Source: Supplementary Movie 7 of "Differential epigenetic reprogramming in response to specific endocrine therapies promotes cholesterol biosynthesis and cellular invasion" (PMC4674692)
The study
The authors compare MCF7 human breast cancer cells (oestrogen receptor positive) with derived lines adapted to different endocrine therapies, looking at their gene regulation and behaviour. One line, LTED (long-term oestrogen deprived), is grown without oestrogen to mimic resistance to aromatase inhibitors.

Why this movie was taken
It is part of a 3D assay with drugs that act on cholesterol synthesis. LTED cells form an organoid in a hanging drop (about 5,000 cells, 5 days), which is then placed in Matrigel and filmed. Here the medium contains lovastatin, an inhibitor of the enzyme HMGCR. Companion movies show mock, ethanol and terbinafine (SQLE inhibitor) treatment. Single panel, greyscale transmitted light, no fluorescent marker described; 93 frames. Frame interval, total duration, dose in this movie and scale are not given; the related measurements compare organoid area at day 0 and day 2.

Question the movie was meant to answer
How does an LTED organoid in Matrigel behave over time in the presence of lovastatin, and do its cells move into the surrounding gel?

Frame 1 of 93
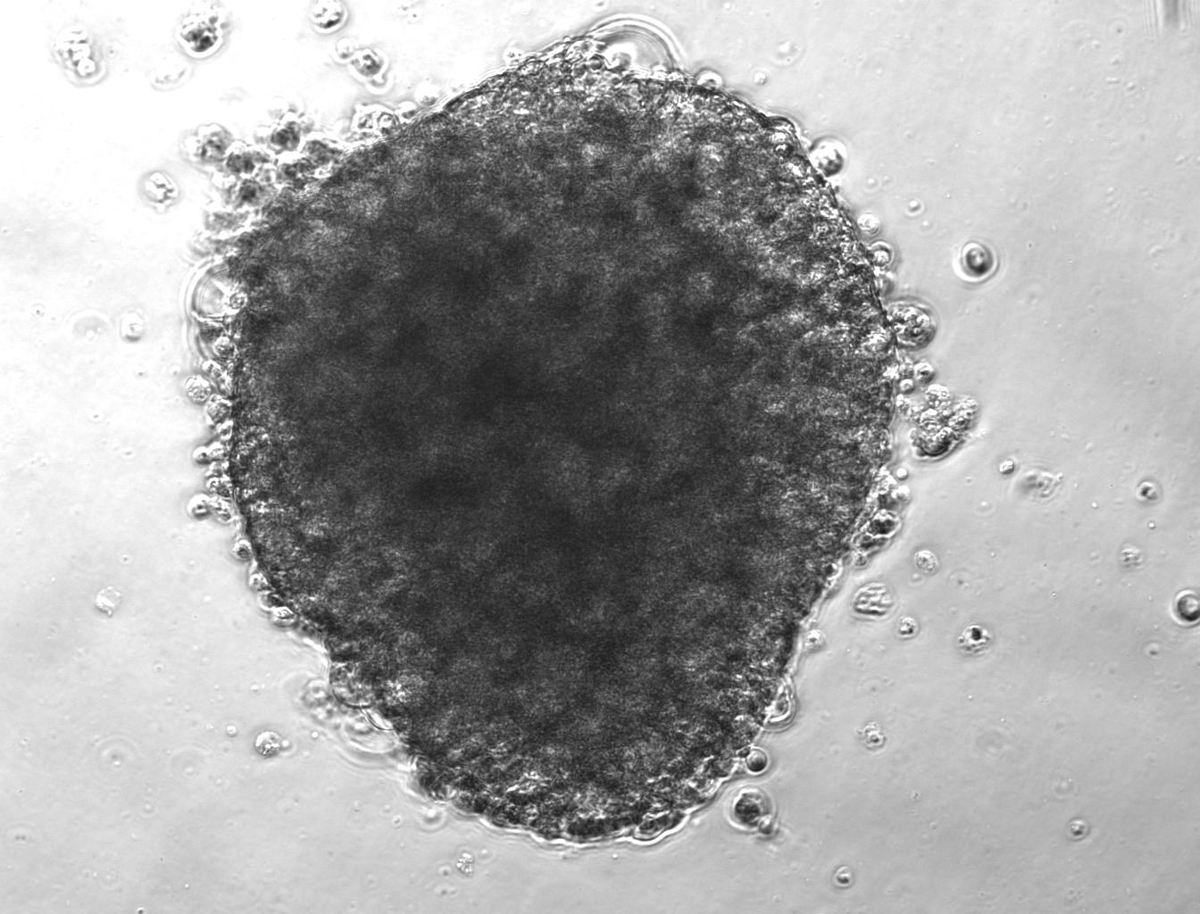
The LTED cells have packed themselves into one cohesive organoid, many cells thick. In the hanging drop, gravity gathers the cells and, in MCF7-type epithelial cells generally, E-cadherin junctions linked to cortical actin then pull the aggregate tight. Here its core blocks most of the transmitted light, while the thinner margin shows a grainy cell texture and a smooth, sharply bounded edge, as expected of a surface layer held under tension.

To invade, margin cells would have to grip Matrigel's laminin and collagen IV through integrins, extend protrusions and loosen or drag their neighbours. Lovastatin blocks HMGCR and so mevalonate production, which feeds both cholesterol synthesis and the prenyl groups that anchor Rho, Rac and Ras to membranes. The drug could therefore curb motility, growth or survival by more than one route, and this movie alone cannot separate them.

At the start I see no strands or spindle-shaped cells entering the gel. Rounded cells, clear blister-like vesicles and small clumps cling to the rim, most densely on one shoulder, and others lie loose nearby. These are probably poorly incorporated or dying cells shed during aggregation and transfer; since they are already present, they cannot be counted as invasion, nor confidently as a drug effect.

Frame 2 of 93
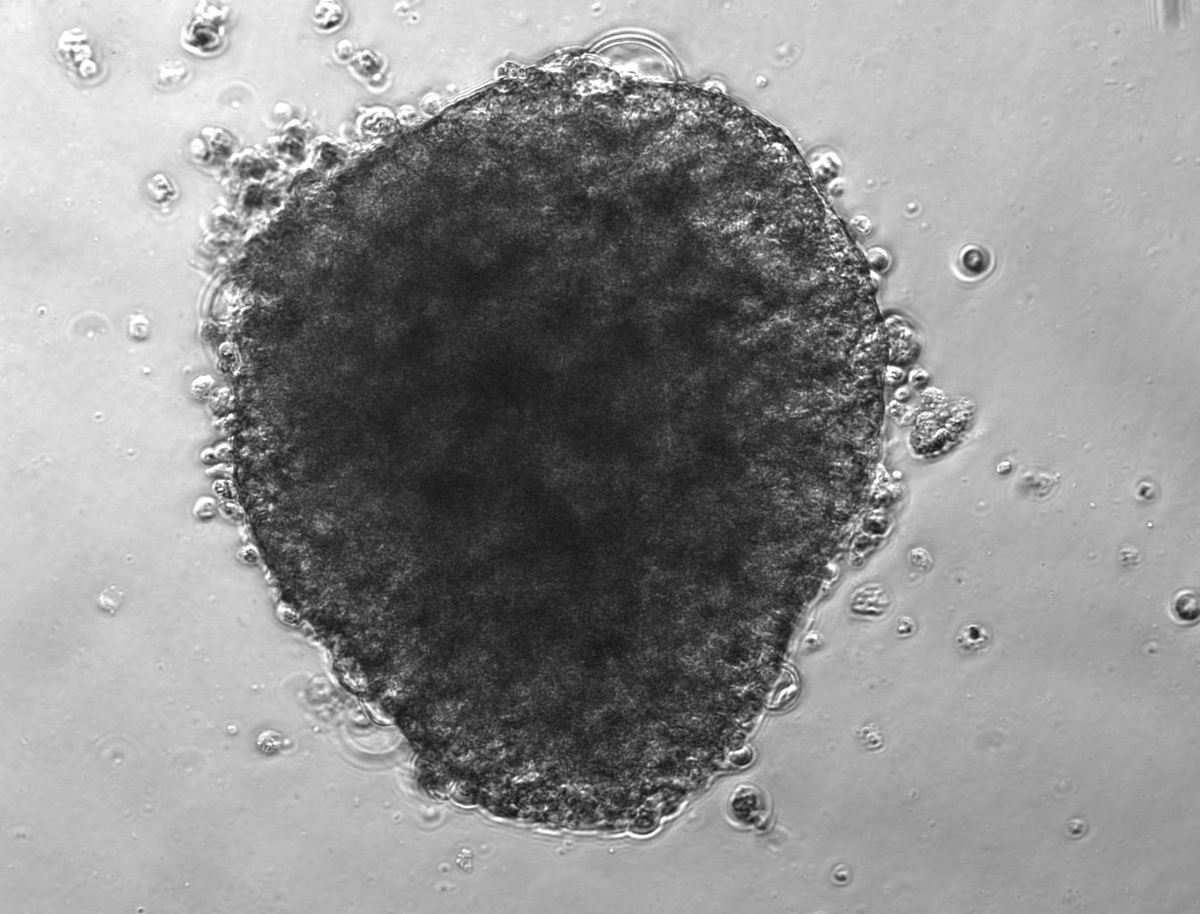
The organoid is rounding up and tightening slightly rather than spreading. Its margin draws inward at the top, the bottom and along the flank facing the large loose clump, while the shallow notch low on the opposite flank evens into a straighter edge. Free cells in the surrounding gel barely shift, so stage drift cannot account for most of this, though a small focus change could contribute. Rounded cells stuck to the retracting flank ride inward with it, which suggests they are attached to its surface.

Smoothing of this kind fits a cohesive tissue whose surface cells stay joined while cortical actomyosin pulls on their junctions, probably as the aggregate settles after transfer. It suggests contractility still works at this point; in other cells, statins take hours or longer to deplete prenylated Rho, so I would not credit lovastatin yet. The core looks darker, but the background dims too, so that is not evidence of denser packing. No cell protrudes into the gel.

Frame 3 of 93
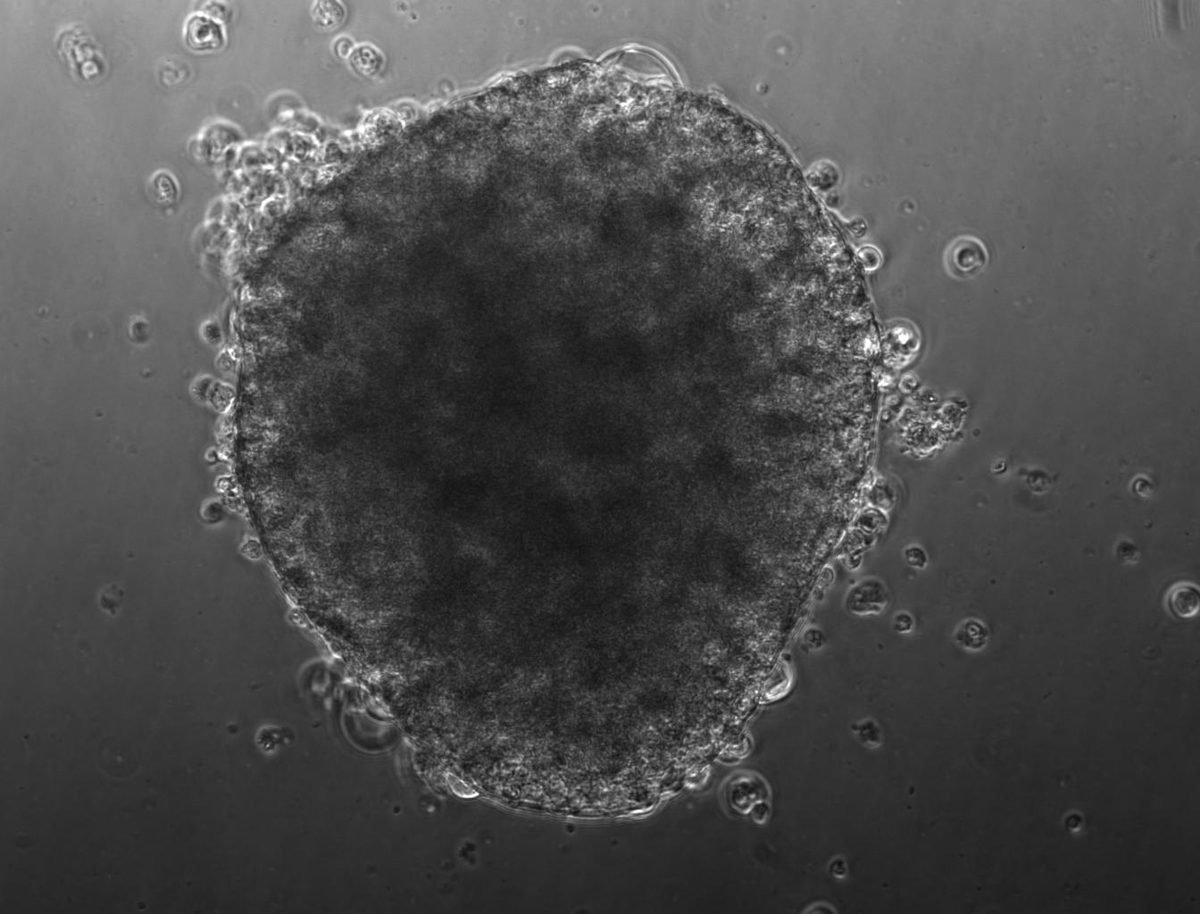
The organoid is still compacting: its margin pulls in slightly at both ends, most clearly at the lower pole, and its outline stays continuous and becomes rounder. This continues the earlier tightening and fits surface cells that remain joined and contract together, probably through junction-linked actomyosin.

Several free cells beyond the right flank and lower pole also shift slightly toward the organoid, while those on the opposite side barely move. This may mean the gel is being drawn inward or is still settling, but the focal plane has clearly changed, so I would not claim that the organoid is pulling on its matrix. The change in focus and lighting also accounts for the brighter cells on the shoulder and the altered core texture, neither of which I would read as cell death or altered density.

No strand or elongated cell enters the gel. Cohesion and contraction still dominate, and a lovastatin effect cannot be inferred.

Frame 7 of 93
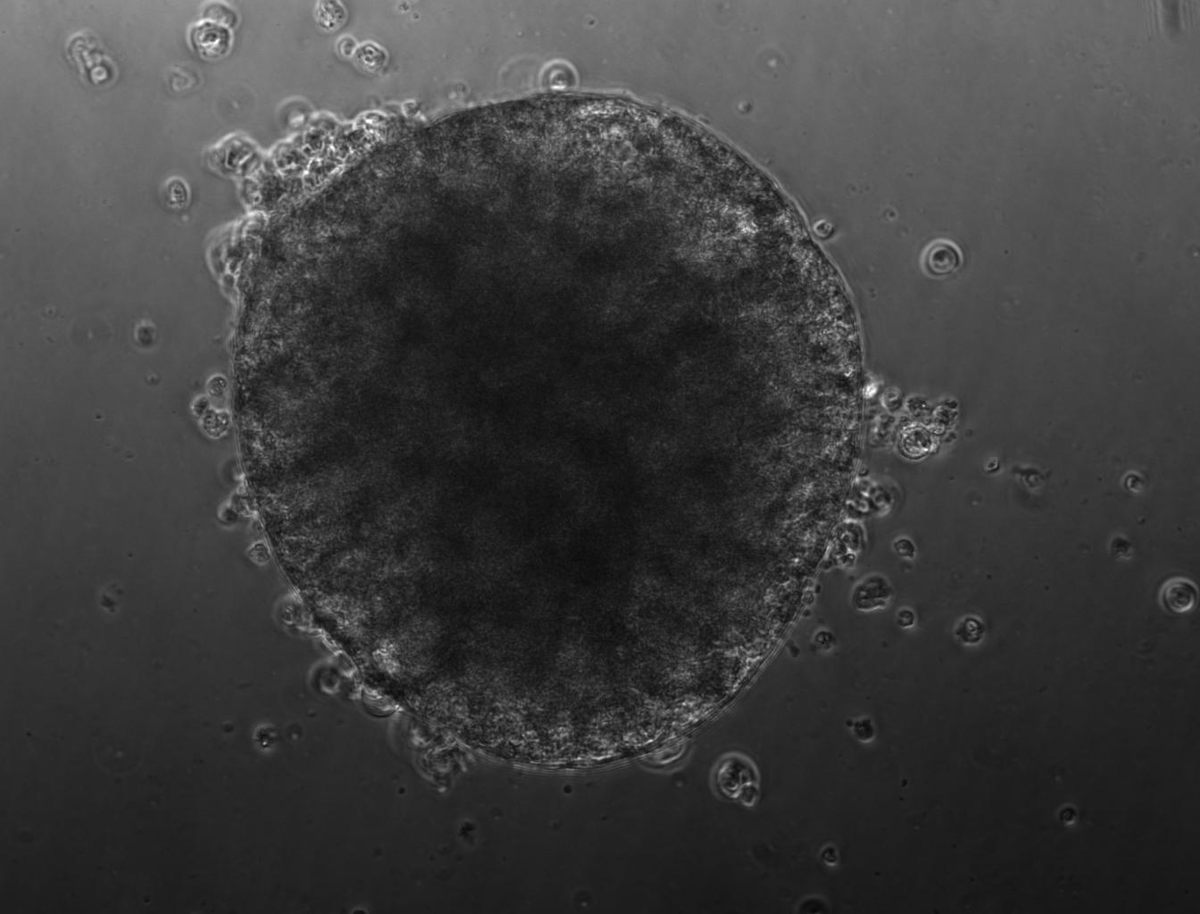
The organoid is still compacting, and its poles retract much more than its flanks: the long axis shortens by roughly a tenth while the width barely changes, so the pear-shaped outline becomes nearly circular. Most of this happens early in the interval and then slows, as expected if cell cohesion and cortical actomyosin tension relax the tissue toward a rounder, lower-tension shape. The core darkens, which fits thicker or denser packing, although focus may contribute.

The blister-like domes on the top and lower-right margin flatten or vanish, leaving a smooth, thin rim. The surface cells have probably spread into a more continuous layer, but I cannot tell whether the domes were absorbed, collapsed or detached.

Free cells on several sides, now including the upper left, shift inward, some more than others. This convergence strengthens the idea that the gel is being drawn in, though gel settling could contribute. No strands invade, and lovastatin's role remains open.

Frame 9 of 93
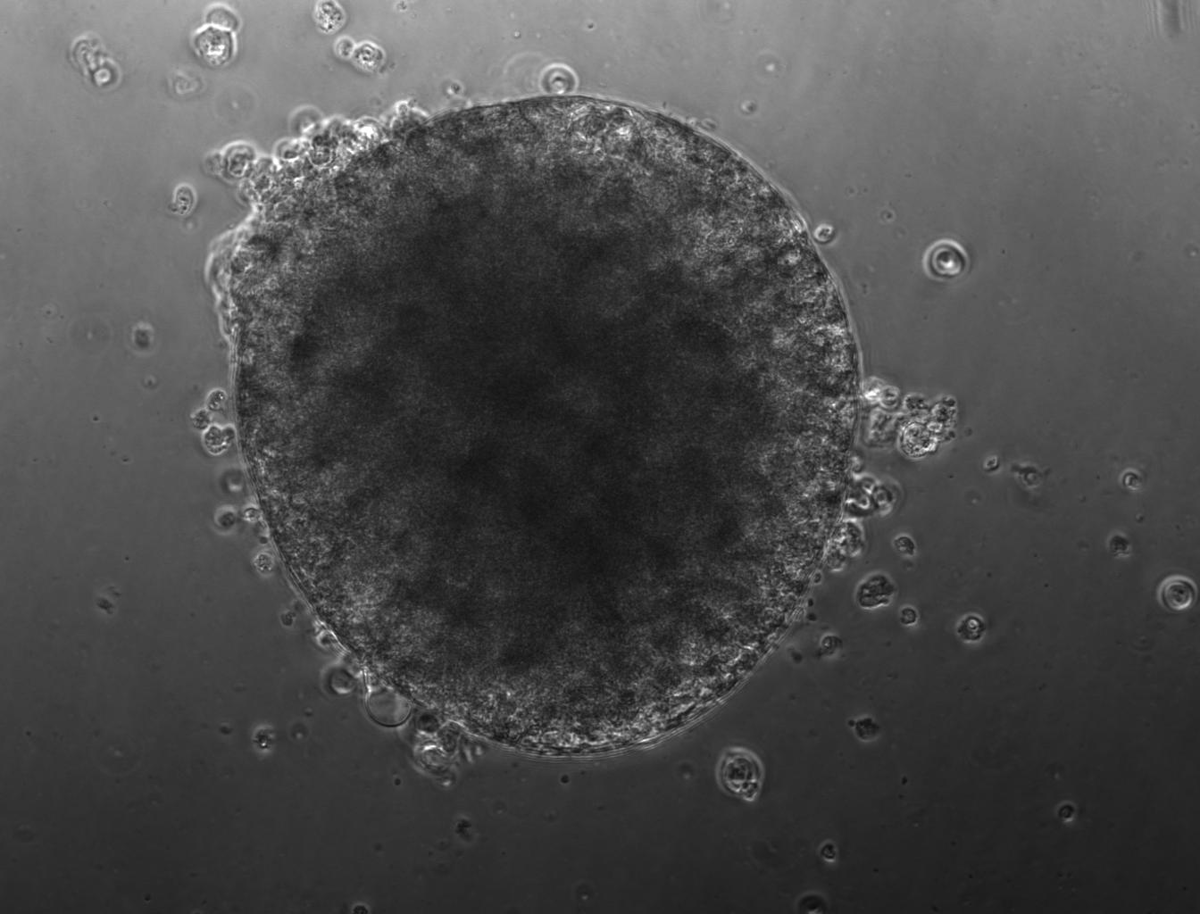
The organoid is still compacting, but much more slowly. Its lower pole draws in a little, shortening the long axis by only about 2–3%, while the flanks barely move. This slowing fits an aggregate nearing a balance between surface contraction and the resistance of its packed cells, though I cannot measure those forces here. The low dome still present on the lower-right margin at frame 7 has gone.

Free cells near the upper-left shoulder edge inward and those below follow the retracting lower pole slightly, whereas those on the right hold or slip back a little. Since the start, however, loose cells on all sides have come inward, the nearer ones by up to about a cell diameter and farther ones by less. Stage drift would move them all the same way, so the gel is more likely being drawn in by the shrinking organoid, as reported around MDA-MB-231 spheroids [PMC13768457]; local settling could add to it.

A clear vesicle at the lower-left margin looks rounder, perhaps a swelling bleb of a dying cell, but focus has shifted, which also explains the changed core texture. No cells extend into the gel, and nothing yet points to lovastatin.

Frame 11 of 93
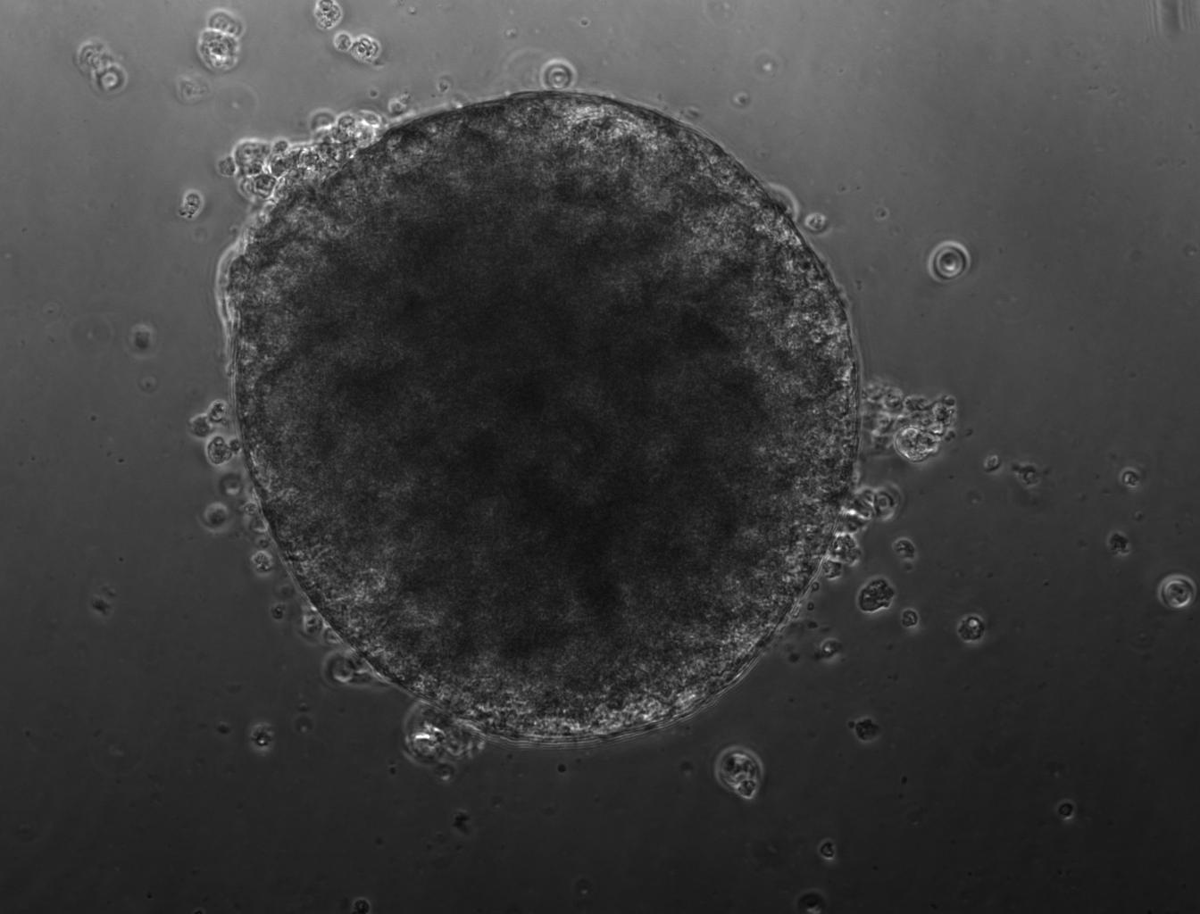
The organoid is still compacting slowly, mainly from its lower pole, which retracts by another 1–2% of the long axis while the flanks hold nearly still. This fits a cohesive, contractile tissue close to its rounded resting shape.

The clear vesicle on the lower-left margin flattens first and is then gone, so it has probably collapsed, burst or been reabsorbed. A low clear dome now stands on the upper-right shoulder, and the bulge on the left shoulder looks smoother. Domes can therefore still form after others are lost, which weakens my earlier suggestion that the surface had settled into a continuous layer. They could be pressure-driven blebs or fluid squeezed from beneath surface cells; neither origin is proven, and focus affects how clearly they show.

The upper-left clump draws into a shorter cluster, baring smooth margin beside it. Its rounded cells are gathering together, not entering the gel. I see no invasion or clear lovastatin effect.

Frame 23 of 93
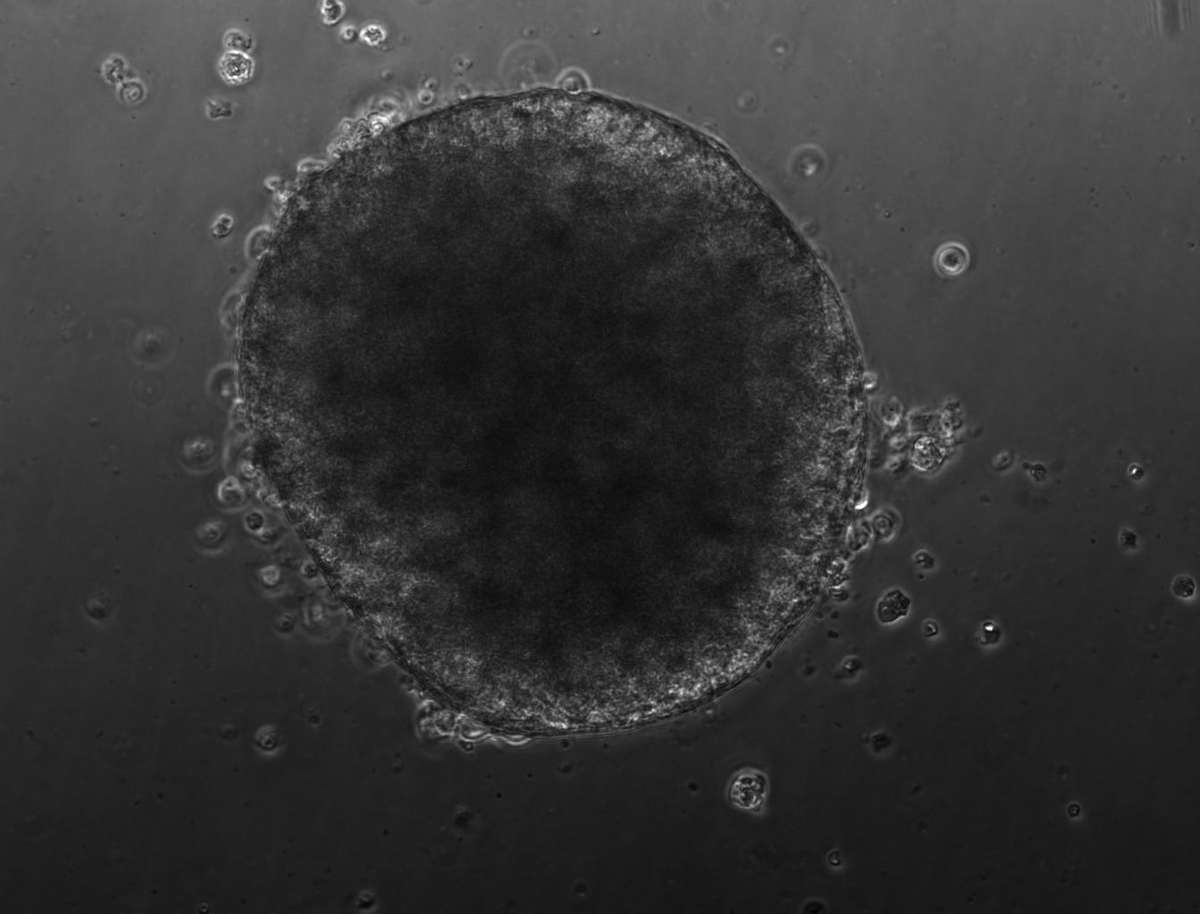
The organoid has largely stopped compacting and is now remodelling its surface: height and width stay within about 1%, while the corner on its upper-left shoulder rounds off and its lower-left flank draws in. Several rounded cells there stay nearly in place as the margin retreats, so not all rim cells are firmly attached.

The upper-left clump splits into two mounds, then spreads into a low, thinning row along the margin. Its cells may be rejoining the cohesive tissue through cadherin contacts, but they could also be dying, detaching or slipping out of the focal plane.

A refractile bulge appears on the left flank and subsides, and shallow clear domes later line that side, consistent with continuing blebbing or fluid release. The upper-right dome moves progressively off the margin as a round vesicle, so it was probably a loosely attached vesicle or dying cell rather than a lifted surface layer.

No strands enter the gel. Without the control movies, this surface turnover cannot be assigned to lovastatin.

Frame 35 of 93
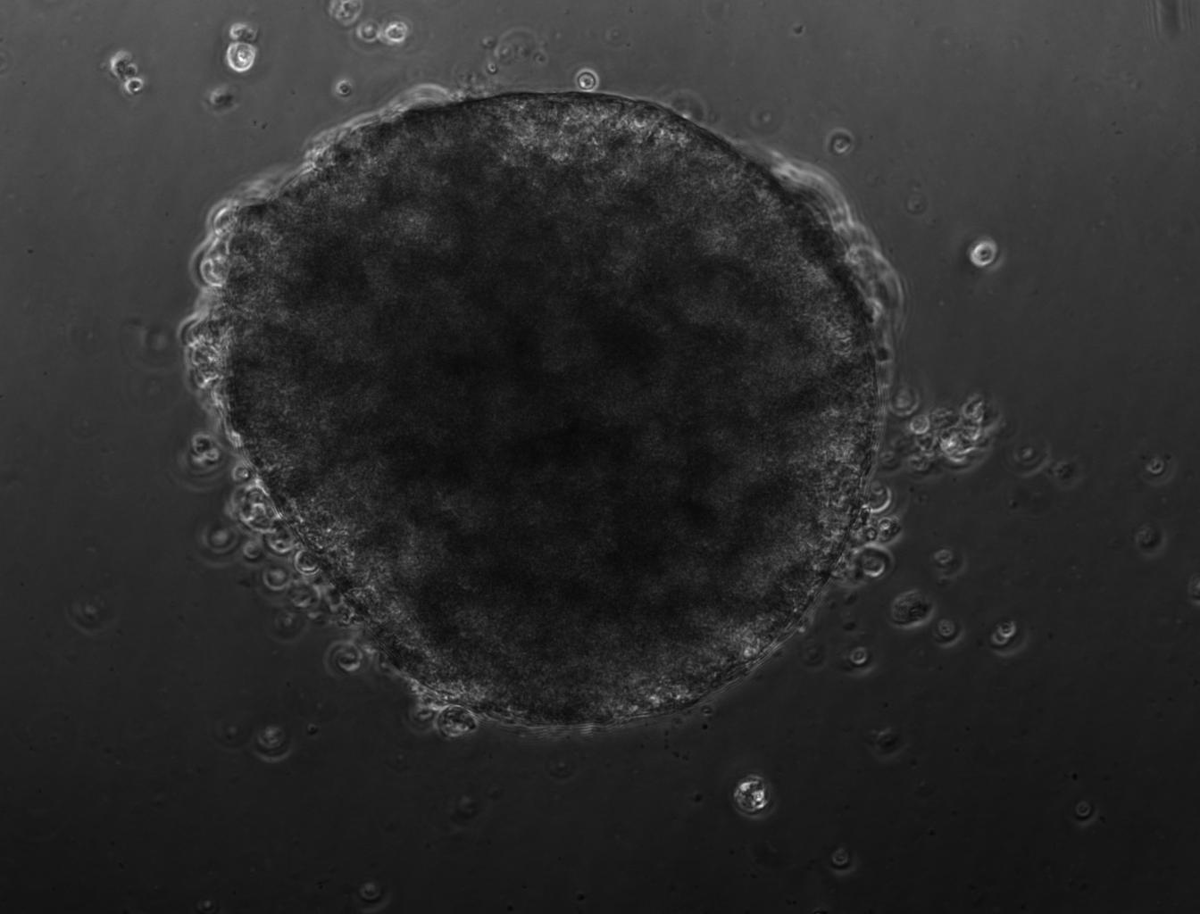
The organoid has switched from compacting to bulging outward. Its dark body widens by roughly 4–5% while its height slips slightly, and clear, overlapping lobes build on both upper flanks. They swell first on the left shoulder, where a large double dome then breaks down into a scalloped band of rounded bodies, and later on the upper-right flank, whose formerly smooth edge is now crowded with lobes.

Free cells beyond the upper-right flank move steadily outward while those below barely shift, so the swelling side is probably pushing the gel. This reverses the inward convergence of earlier frames. Focus drift changes how the lobes look but would not readily produce that displacement.

The lobes could be large blebs, fluid-filled domes or surface cells rounding up and loosening. All would fit local failure of cortical or junctional restraint, but I cannot tell dying cells from motile ones. The fronts are broad and blunt, with no strands or elongated cells, so this is surface protrusion rather than demonstrated invasion, and a lovastatin effect remains unproven.

